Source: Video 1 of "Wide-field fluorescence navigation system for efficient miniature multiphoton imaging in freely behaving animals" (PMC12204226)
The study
The authors build a one-photon wide-field fluorescence microscope with a long working distance, meant for finding regions of interest in the mouse brain before switching to a miniature two- or three-photon headpiece.

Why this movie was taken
It is part of the performance testing of the wide-field microscope in vivo. A head-fixed, awake C57BL/6 mouse is imaged through a glass cranial window over primary motor cortex (M1). Neurons express a virally delivered calcium indicator under the hSyn promoter (GCaMP6s in the video caption, GCaMP6f in one sentence of the text); it is brighter when calcium rises. Single greyscale panel, about 470 nm excitation. The stack's minimum projection was subtracted and motion artifacts were corrected, so grey levels are not raw fluorescence. Recorded at 25 Hz, played at 4× speed; no clock is printed. Field of view 3.76 × 2.35 mm; scale bar 0.5 mm.

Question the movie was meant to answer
What neuronal calcium signals, if any, can this microscope detect across a multimillimetre cortical window, and with what spatial detail?

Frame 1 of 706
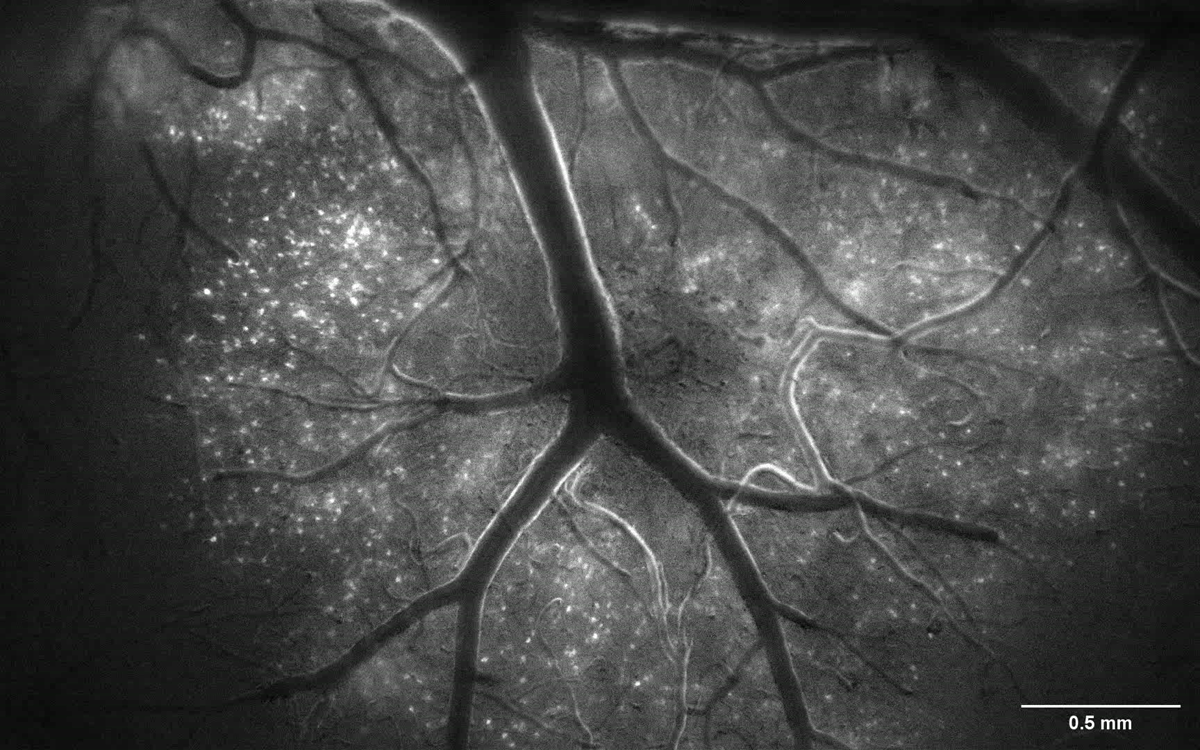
The system is a living sheet of primary motor cortex in an awake mouse, where neurons carry GCaMP under the hSyn promoter. When a neuron fires, calcium enters through voltage-gated channels, binds the indicator and brightens it; the signal then outlasts the spikes by hundreds of milliseconds, so each flash is a slow, smoothed report of firing. The movie asks whether one-photon imaging can pick out such events cell by cell across millimetres of cortex.

Many neurons already stand out as compact spots about 15–20 µm across, the size expected of slightly blurred cell bodies, probably in superficial layers. They are densest and brightest in a patch beside the large branching vessel, with sparser groups across the vessel and between its lower branches. This patchiness could reflect uneven viral expression as much as local activity. The diffuse glow between spots probably combines neuropil calcium with out-of-focus cells. Pial vessels appear dark because they lack indicator and their haemoglobin absorbs light; the thick trunk is probably a draining vein. Bright vessel edges may reflect wall movement or residual motion rather than neuronal calcium.

Minimum subtraction makes brightness a height above each pixel's own low point, so bright neurons may be active now, but only changes over time can show it.

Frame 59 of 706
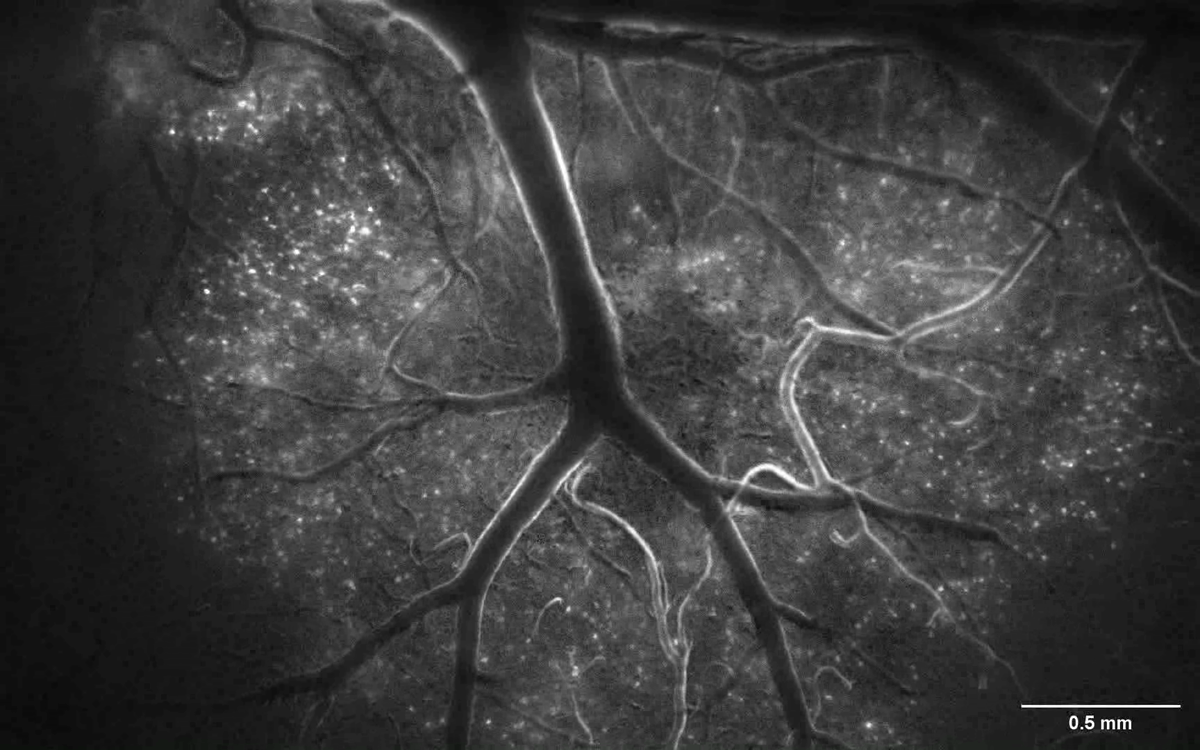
The cortex shifts from a broadly active-looking state to a quieter one, but not in one smooth decline. Calcium in neuropil sags, recovers about two-thirds of the way through, then falls on both sides of the large vein. Bleaching would not reverse like this. Somata in the dense patch and between the lower vein branches dim throughout, whereas many cell bodies beyond the looping vessel brighten during the first two-thirds and then hold. Opposite changes in nearby groups favour real differences in firing between neurons.

Small pial vessels also change. The walls of the looping vessel draw together, from about 37 to 32 µm across on its vein-facing arm, while the thick vein keeps its width to within about 1%. This looks like arteriole constriction: less absorbing blood covers the tissue along the walls, so the vessel and its upstream-looking branches brighten above each pixel's minimum. Focus drift should affect the vein walls too, so it is a weaker explanation. The narrowing begins before the final fall in glow, so it may follow activity that ended before recording rather than this decline, and the brightening should not be read as neuronal calcium.

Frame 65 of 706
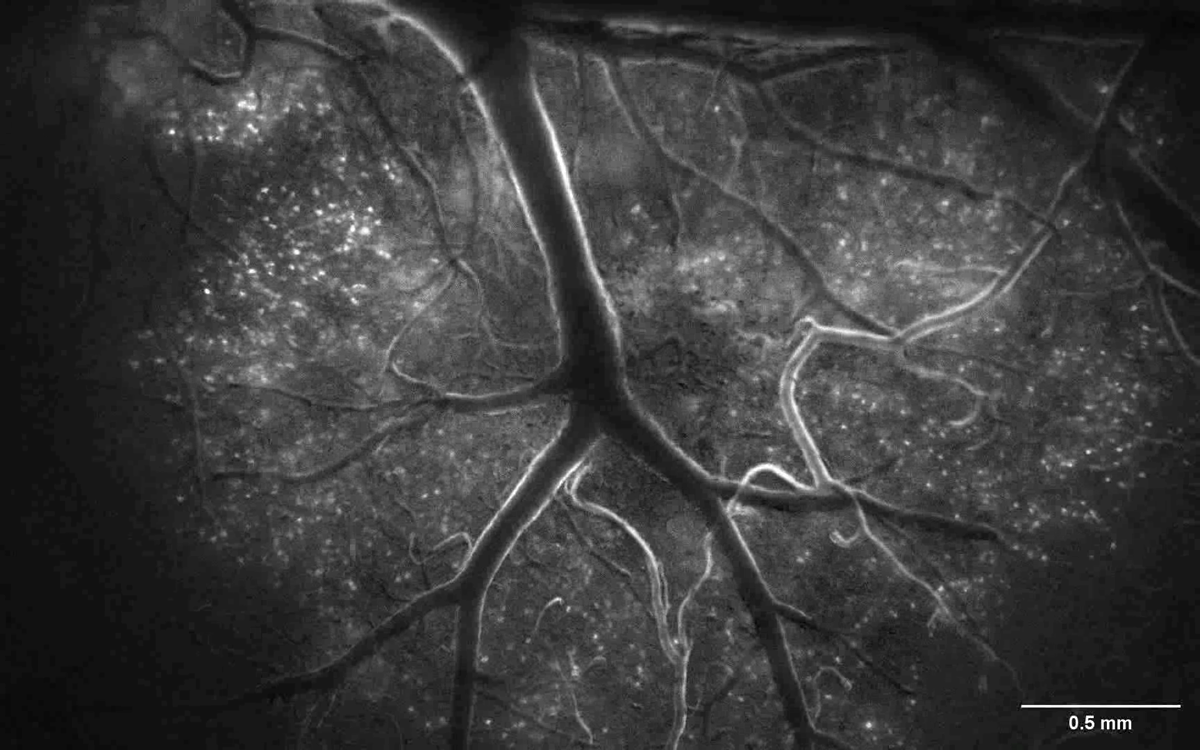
The neuronal population holds nearly steady, with no clear new calcium transient over this short interval. The same cell bodies stay bright in the dense patch and beyond the looping vessel, while the neuropil glow barely changes. Six frames span about a quarter of a second if every recorded frame was kept, or about one second if frames were skipped for 4× playback. GCaMP6, especially the slow variant, can hold its signal that long after a burst, so steady brightness need not mean steady firing. Strong expression could also keep these cells visible.

The fine vessels beside the large vein do become more distinct, with thin branches emerging from the surrounding glow. Most of this happens in a single step and then persists, too abruptly for a typical change in vessel calibre. A video-compression refresh is more likely. Contrast alone is therefore not enough to claim a vascular response in fine vessels; the looping vessel's wall-to-wall width, which stays near its narrowed value, is the safer guide.

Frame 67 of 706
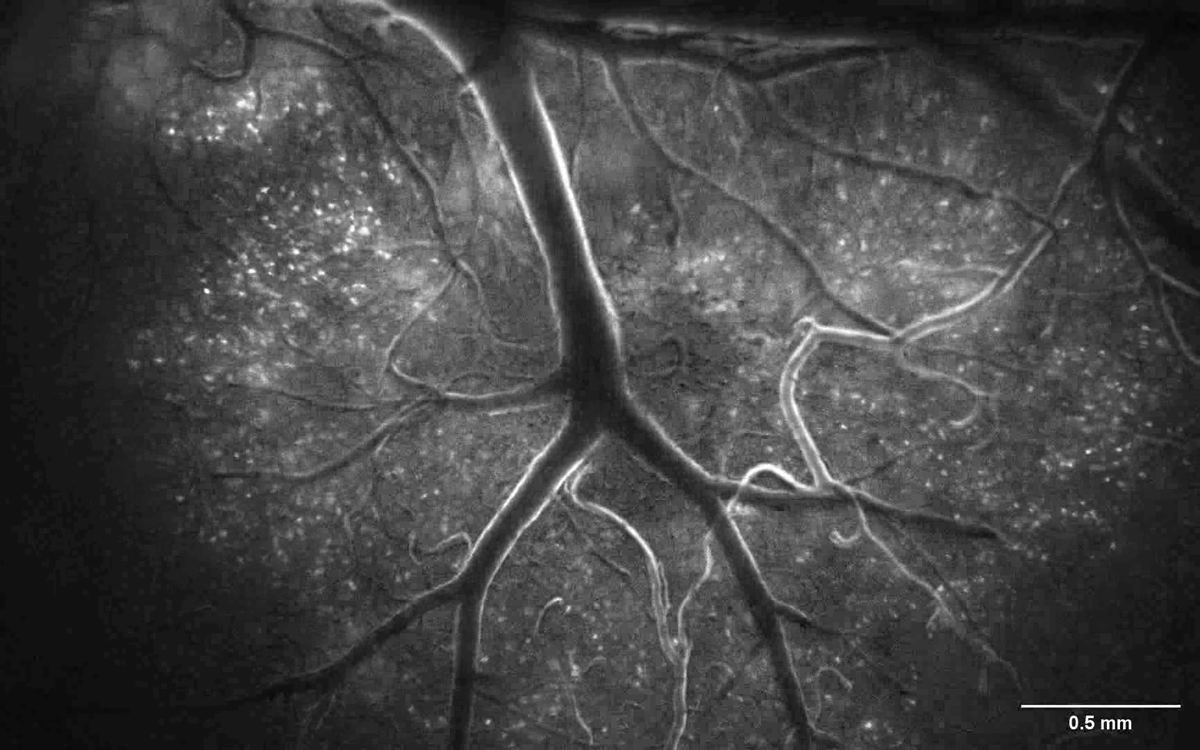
The tissue between cells brightens together on both sides of the large vein, by about 15% in one sampled step, while the same cell bodies stay bright and none clearly switches on or off. A shared rise in neuropil calcium would do this, since axons and dendrites across the field can receive common input, and tissue haze would also scatter over the vein, which carries no indicator but lifts in proportion. The interval is about 80 ms if every recorded frame was kept, or about 320 ms if frames were skipped; the shorter time would be fast for GCaMP6s but possible for GCaMP6f.

A brief change in illumination or focus is the main alternative, because the rise is nearly the same fraction everywhere and cell bodies gain no contrast over their surroundings. The looping vessel and vein keep their calibre, giving no sign of a vascular response.

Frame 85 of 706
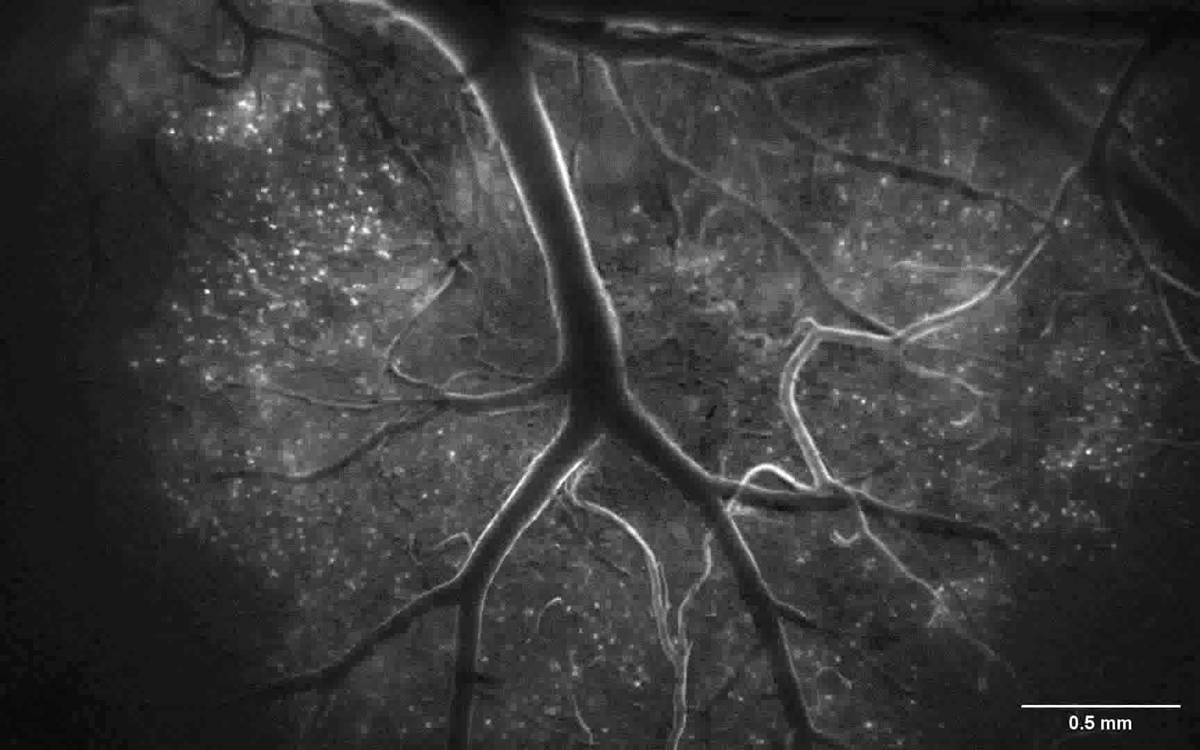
The shared rise in neuropil signal peaks early and then subsides, while most dense-patch cell bodies remain bright. The glow on both sides of the large vein holds briefly, then sinks steadily from about a third of the way through, returning by the end to roughly its level before the rise. The fall is progressive, over about 0.5 s if every frame was kept or about 2 s if frames were skipped. An abrupt onset with a slower decline is what a GCaMP transient in neuropil would look like, though an optical disturbance that relaxes remains possible.

The decline is uneven. Neuropil falls most across the vein, somata beyond and inside the looping vessel dim modestly with it, and tissue below the patch's side branch, toward its outer margin, loses little. This difference favours local calcium changes over a purely field-wide optical one. Blocky compression in the final frame hides fine vessels and may sharpen the last part of the loss. The looping vessel stays near its narrowed width, so no new vascular response accompanies the transient.

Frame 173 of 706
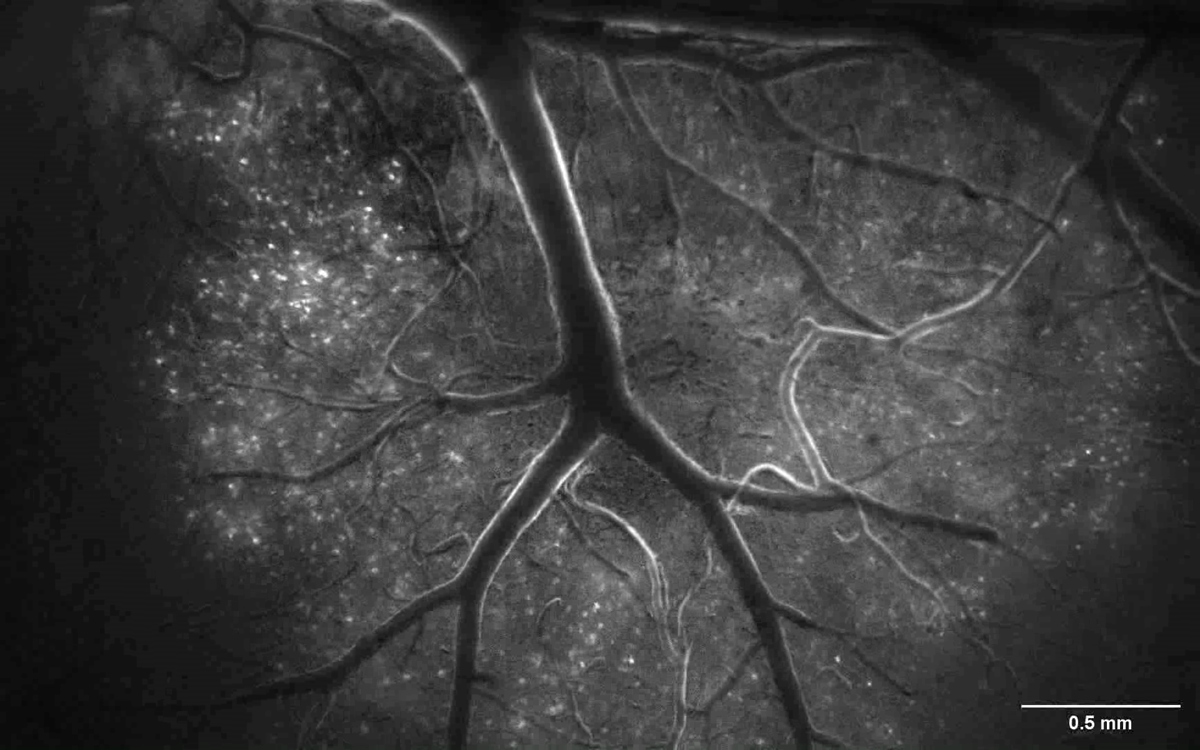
The cortex re-enters a more active state through a shared rise in glow that then settles into a new regional pattern. Over about 3.5 s (14 s if frames were skipped), neuropil first keeps sinking, then brightens on both sides of the large vein to a peak about two-thirds of the way through, too progressively for a compression refresh. As this subsides, somata and glow near the dense patch's centre and cells between the lower vein branches stay raised. The uppermost cluster has faded, tissue between it and the vein darkens, and cells beyond the looping vessel dim. These opposite changes argue against illumination or bleaching alone and suggest that local groups of neurons change their firing separately.

The looping vessel then dilates: its walls move apart from about 31 to 35 µm while the vein changes by only about 1%. Widening becomes clear about 20 frames after the glow begins to rise (0.8 s, or 3.2 s if frames were skipped), and the walls lose brightness as more absorbing blood covers them. This lag fits neurovascular coupling. In unanaesthetised animals, sensory input drives dilations of about 20% in cerebral arteries (PMC7556878), so this size is plausible. Defocus would bring the walls together in appearance, so it does not explain the change.

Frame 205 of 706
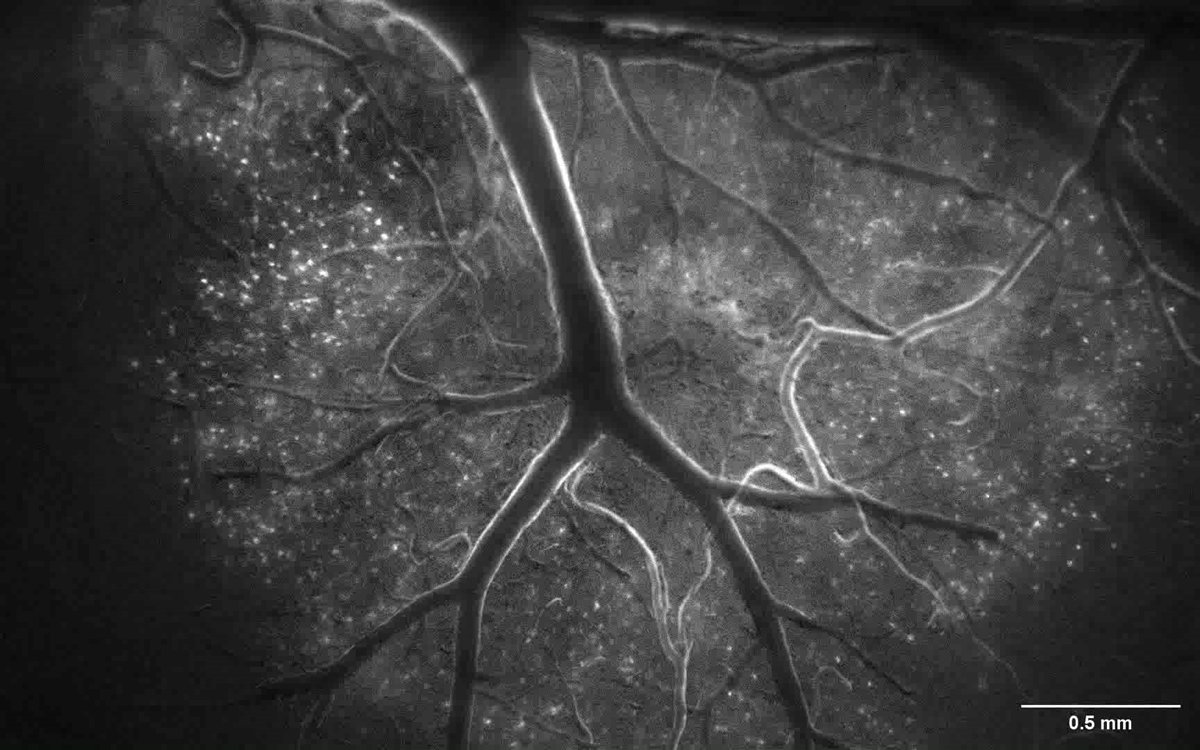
Activity spreads across the large vein: neuropil calcium rises around the looping vessel while the glow in the dense patch and between the lower vein branches weakens. From about midway, a diffuse glow builds between the vein and the top of the looping vessel and persists. Few cell bodies resolve inside it, so it is probably neuropil calcium, from axons and dendrites receiving shared input, mixed with out-of-focus somata. At about the same time, scattered somata inside and beyond the looping vessel brighten and stay bright. In the dense patch the central glow subsides, yet its somata hold their brightness or gain slightly against it, so input to the patch may be easing while its cells still hold calcium. These opposite regional changes are hard to explain by bleaching or uniform illumination.

The looping vessel brightens again as its walls draw back slightly, from about 35 to 34 µm on the vein-facing arm, which fits recovery from the dilation just before. Late on, fine vessels beside the dense patch turn from dark to bright; they may share this constriction, but they are too thin here to measure.

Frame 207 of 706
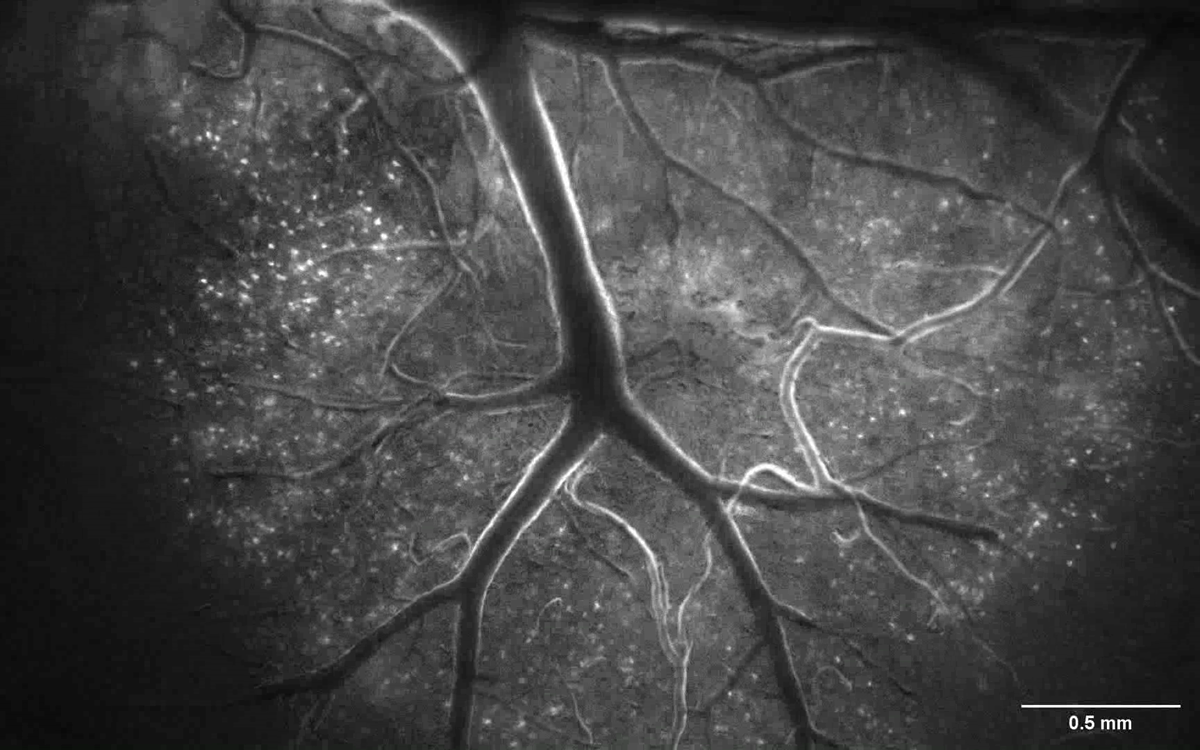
Neuropil signal rises again across the field, by nearly a tenth in one sampled step, on top of the regional pattern just reached. Neuropil between the large vein and the top of the looping vessel still glows, somata beyond that vessel stay bright, and the same cells stand out in the dense patch; none clearly switches on or off. Two frames cover about 80 ms, or about 320 ms if frames were skipped.

The rise resembles the one at frame 67: nearly proportional everywhere, including scattered light over the vein, with no gain in cell-body contrast. A brief cortex-wide input to axons and dendrites is possible, and so is an illumination or focus change. The vein and looping vessel keep their calibre, giving no sign of a vascular response.

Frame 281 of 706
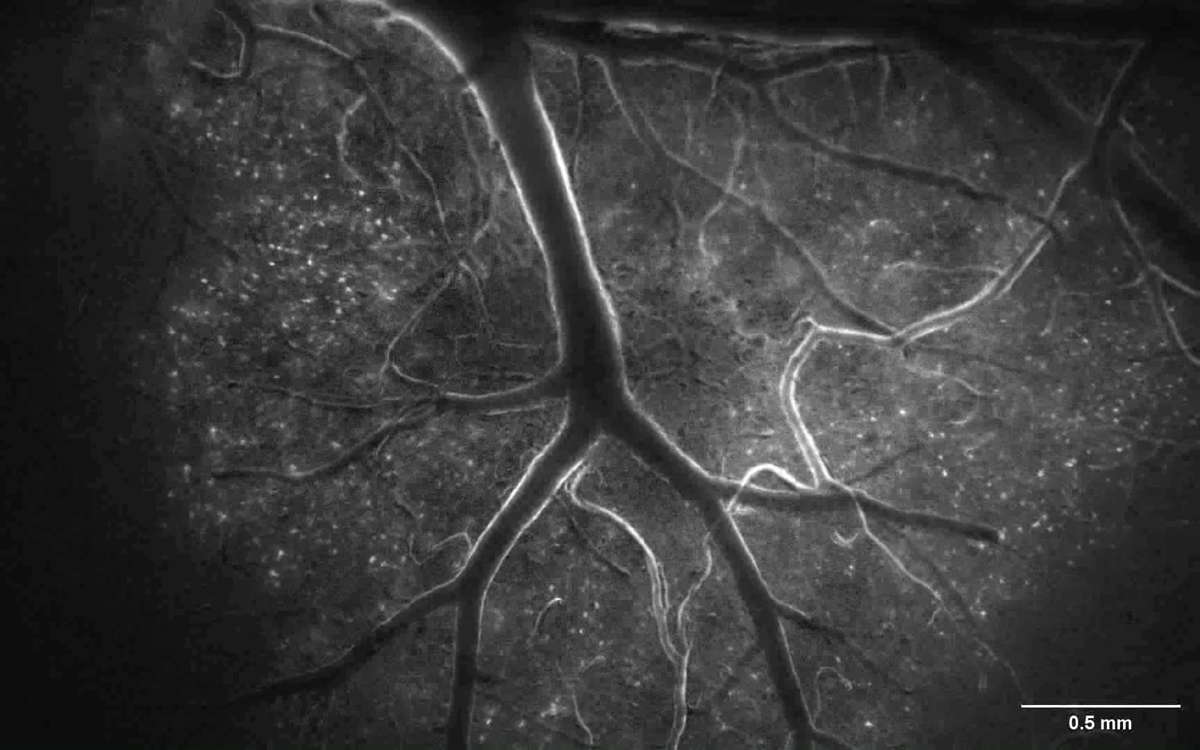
Calcium falls gradually in the dense patch and later in the neuropil across the large vein, so activity again seems to move between territories over about 3 s (12 s if frames were skipped). The shared rise seen just before fades within about the first quarter. The patch then loses glow and soma signal progressively, as expected when firing drops and cells clear calcium from GCaMP6. Tissue between the side branch and the lower vein branch dims with it. Across the vein, the neuropil glow holds through the middle of the interval and drops mainly at the end. Meanwhile somata beyond the looping vessel brighten to a peak past midway, and tissue beside that vessel brightens too. These staggered, opposite changes argue against bleaching alone.

Many somata remain visible, but those in the dense patch look slightly streaked at the end, so compression or residual motion may exaggerate their dimming. Fine vessels across the vein brighten progressively before the glow there falls. The looping vessel narrows by only about 1 µm, so a small continuing loss of blood volume is possible but weakly supported.

